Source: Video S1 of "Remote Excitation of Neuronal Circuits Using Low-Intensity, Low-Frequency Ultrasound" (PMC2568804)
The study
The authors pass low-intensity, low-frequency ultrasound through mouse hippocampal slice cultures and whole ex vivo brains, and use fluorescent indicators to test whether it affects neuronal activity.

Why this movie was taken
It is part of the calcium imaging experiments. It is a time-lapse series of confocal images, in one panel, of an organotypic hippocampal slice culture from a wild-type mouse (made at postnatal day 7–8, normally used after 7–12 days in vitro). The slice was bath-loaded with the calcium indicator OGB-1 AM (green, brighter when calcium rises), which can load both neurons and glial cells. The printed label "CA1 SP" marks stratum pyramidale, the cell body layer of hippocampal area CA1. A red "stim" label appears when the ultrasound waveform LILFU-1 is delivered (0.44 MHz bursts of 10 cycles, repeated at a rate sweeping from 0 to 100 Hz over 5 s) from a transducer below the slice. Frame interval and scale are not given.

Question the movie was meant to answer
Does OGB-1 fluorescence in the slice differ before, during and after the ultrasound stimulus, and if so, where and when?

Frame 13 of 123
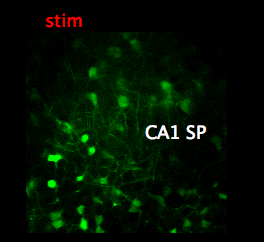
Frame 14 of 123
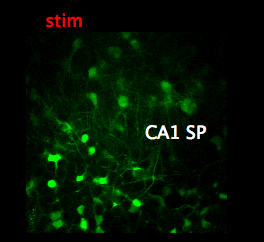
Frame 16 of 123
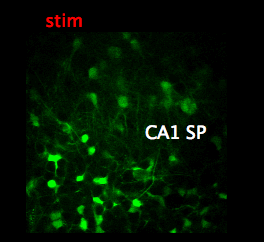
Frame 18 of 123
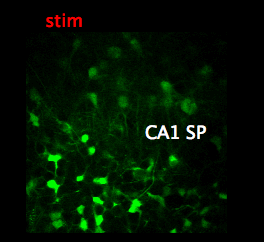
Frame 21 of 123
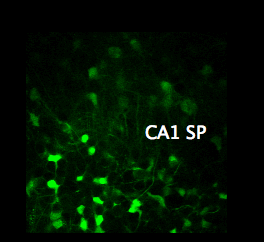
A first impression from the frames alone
The responsive zone looks much smaller than the acoustic wavelength, so the beam alone should not set its edge. Seen: about half of the field responds in a rounded zone, while cells farther along the layer and at the lower right barely change. Known: at 0.44 MHz the wavelength in water or tissue is about 3.4 mm. The field is only some tens of cell bodies across, probably a fraction of a millimetre although no scale is given. Inference: pressure should vary little across it, so the boundary probably reflects network connectivity, local sensitivity, dye loading or spread from a focus. This favours a triggered local network event over uniform direct excitation.

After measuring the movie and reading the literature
Ultrasound response starts centrally and spreads outward
In one recording of one brain slice, calcium rose first in a central patch when ultrasound was applied and many outlying cells joined seconds later, so the edge of the response moved and is unlikely to be the edge of the much wider ultrasound beam.

The cause of the zone cannot be tested here: there is one OGB-1 movie, with one trial, no sham, blocker, glial marker or pressure map. Video S2 shows no zone edge; all 144 tiles brighten within frames 24-26.

What is seen is a rounded response. All 52 detected cells within 90 px of the centre respond, against 6 of 17 beyond 110 px (distance AUC 0.92, matched shuffled maximum 0.77). Well-loaded cells show the same fall with distance, so clipped dark pixels do not explain it.

The reader took the edge as fixed. It is not: recruited area is 12.5% at frame 12, 56% at 13 and 82% at 21. Neuropil at two central patches brightens first, one frame before the label. In the core, 18 of 22 cells reach half-rise by frame 13; farther out, 37 of 59 do so only after frame 14. Overall timing follows distance (rho 0.72, 81 cells).

Several measurements count against a clean wave. Beyond 60 px the ordering is weak in short windows (rho 0.15 before frame 16) and reaches 0.58 only when later events are counted. Five distant cells are early. Bright cells lag dim ones at equal distance, although distance ordering persists within each class. There is no significant delay upward (12 cells). I therefore claim delayed outer recruitment in this slice, not a measured wave; the speed is uncertain.

The acoustic argument is sound as inference. The transducer is 35 mm wide and about 4.5 mm away; the field is probably about 0.2 mm, against a 3.4 mm wavelength. A bulk pressure edge inside the field is unlikely. A bubble or local streaming could still act on that scale; the authors report seeing no cavitation. Dye loading is unlikely, since non-responders are brighter at baseline and 12 of 17 rise later. A chance burst is less likely because no later frame has more than 5 stepping cells, against 42 at frame 13, but the early onset keeps it open.

I favour a locally started tissue event at about 55%. The paper's partial block by glutamate antagonists and glial transients allow it; cultured neurons can respond without synapses. Mechanically triggered astrocyte waves are a known relative. The source paper's six figures and Fig. S1 show no map of zone, latency or spread. What remains new is the spatial order in one recording.

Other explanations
1) Direct excitation with differing sensitivity and cell class (20%): seen in its favour, bright cells lag dim ones at equal distance and far early cells exist. Against: distance ordering persists within each class. A sensitivity gradient acting during the 0-100 Hz sweep is not excluded for rises before frame 20.
2) Submillimetre mechanical source such as bubble, streaming or reflection (15%): not excluded. The authors state they saw no cavitation by optical microscopy; in-plane drift shows no jump; no displacement data.
3) Spontaneous event coinciding with the label (10%): for it, frame-11 onset and no repeat. Against, no comparable event elsewhere: 42 stepping cells at frame 13 vs at most 5 per frame in 40-123 and 0 in 2-10; the paper obtained repeated-trial responses in 19 cells from 3 slices. The ten baseline frames are too few to exclude it.
4) Dye loading, vignetting, clipping: unlikely as the main cause. The 17 non-responders have higher median baseline (38 vs 16) and 12/17 rise after frame 40. Clipping can hide faint neuropil.
5) Raster timing: rejected; delays last many frames and occur left, right and down.

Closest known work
Nearest: PMC2568804 (source, opened): same event, partial responders and a network contribution; left as new is only the spatial order in this one movie. PMC5640625 (opened, passages): mechanically triggered astrocyte waves in culture, 22.6 um/s proximal, 9.3 um/s distal, radius ~200 um; similar outward recruitment and speed range, but astrocyte culture, poke-triggered, no ultrasound. PMC8789820 (opened, passages): ultrasound excites cultured cortical neurons with little effect of AP5/CNQX; differs in preparation and speaks against a necessarily synaptic route.

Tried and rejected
Fixed boundary. Dye loading or clipping as sole cause. Drift, duplicates, smoothing. Raster delay. Linear against diffusive front: R2 0.32 vs 0.31, undecidable. A clean continuous wave: not established, window-dependent beyond 60 px. Ten literature searches found no ultrasound study mapping spread from a focus in a slice; titles and abstracts only.

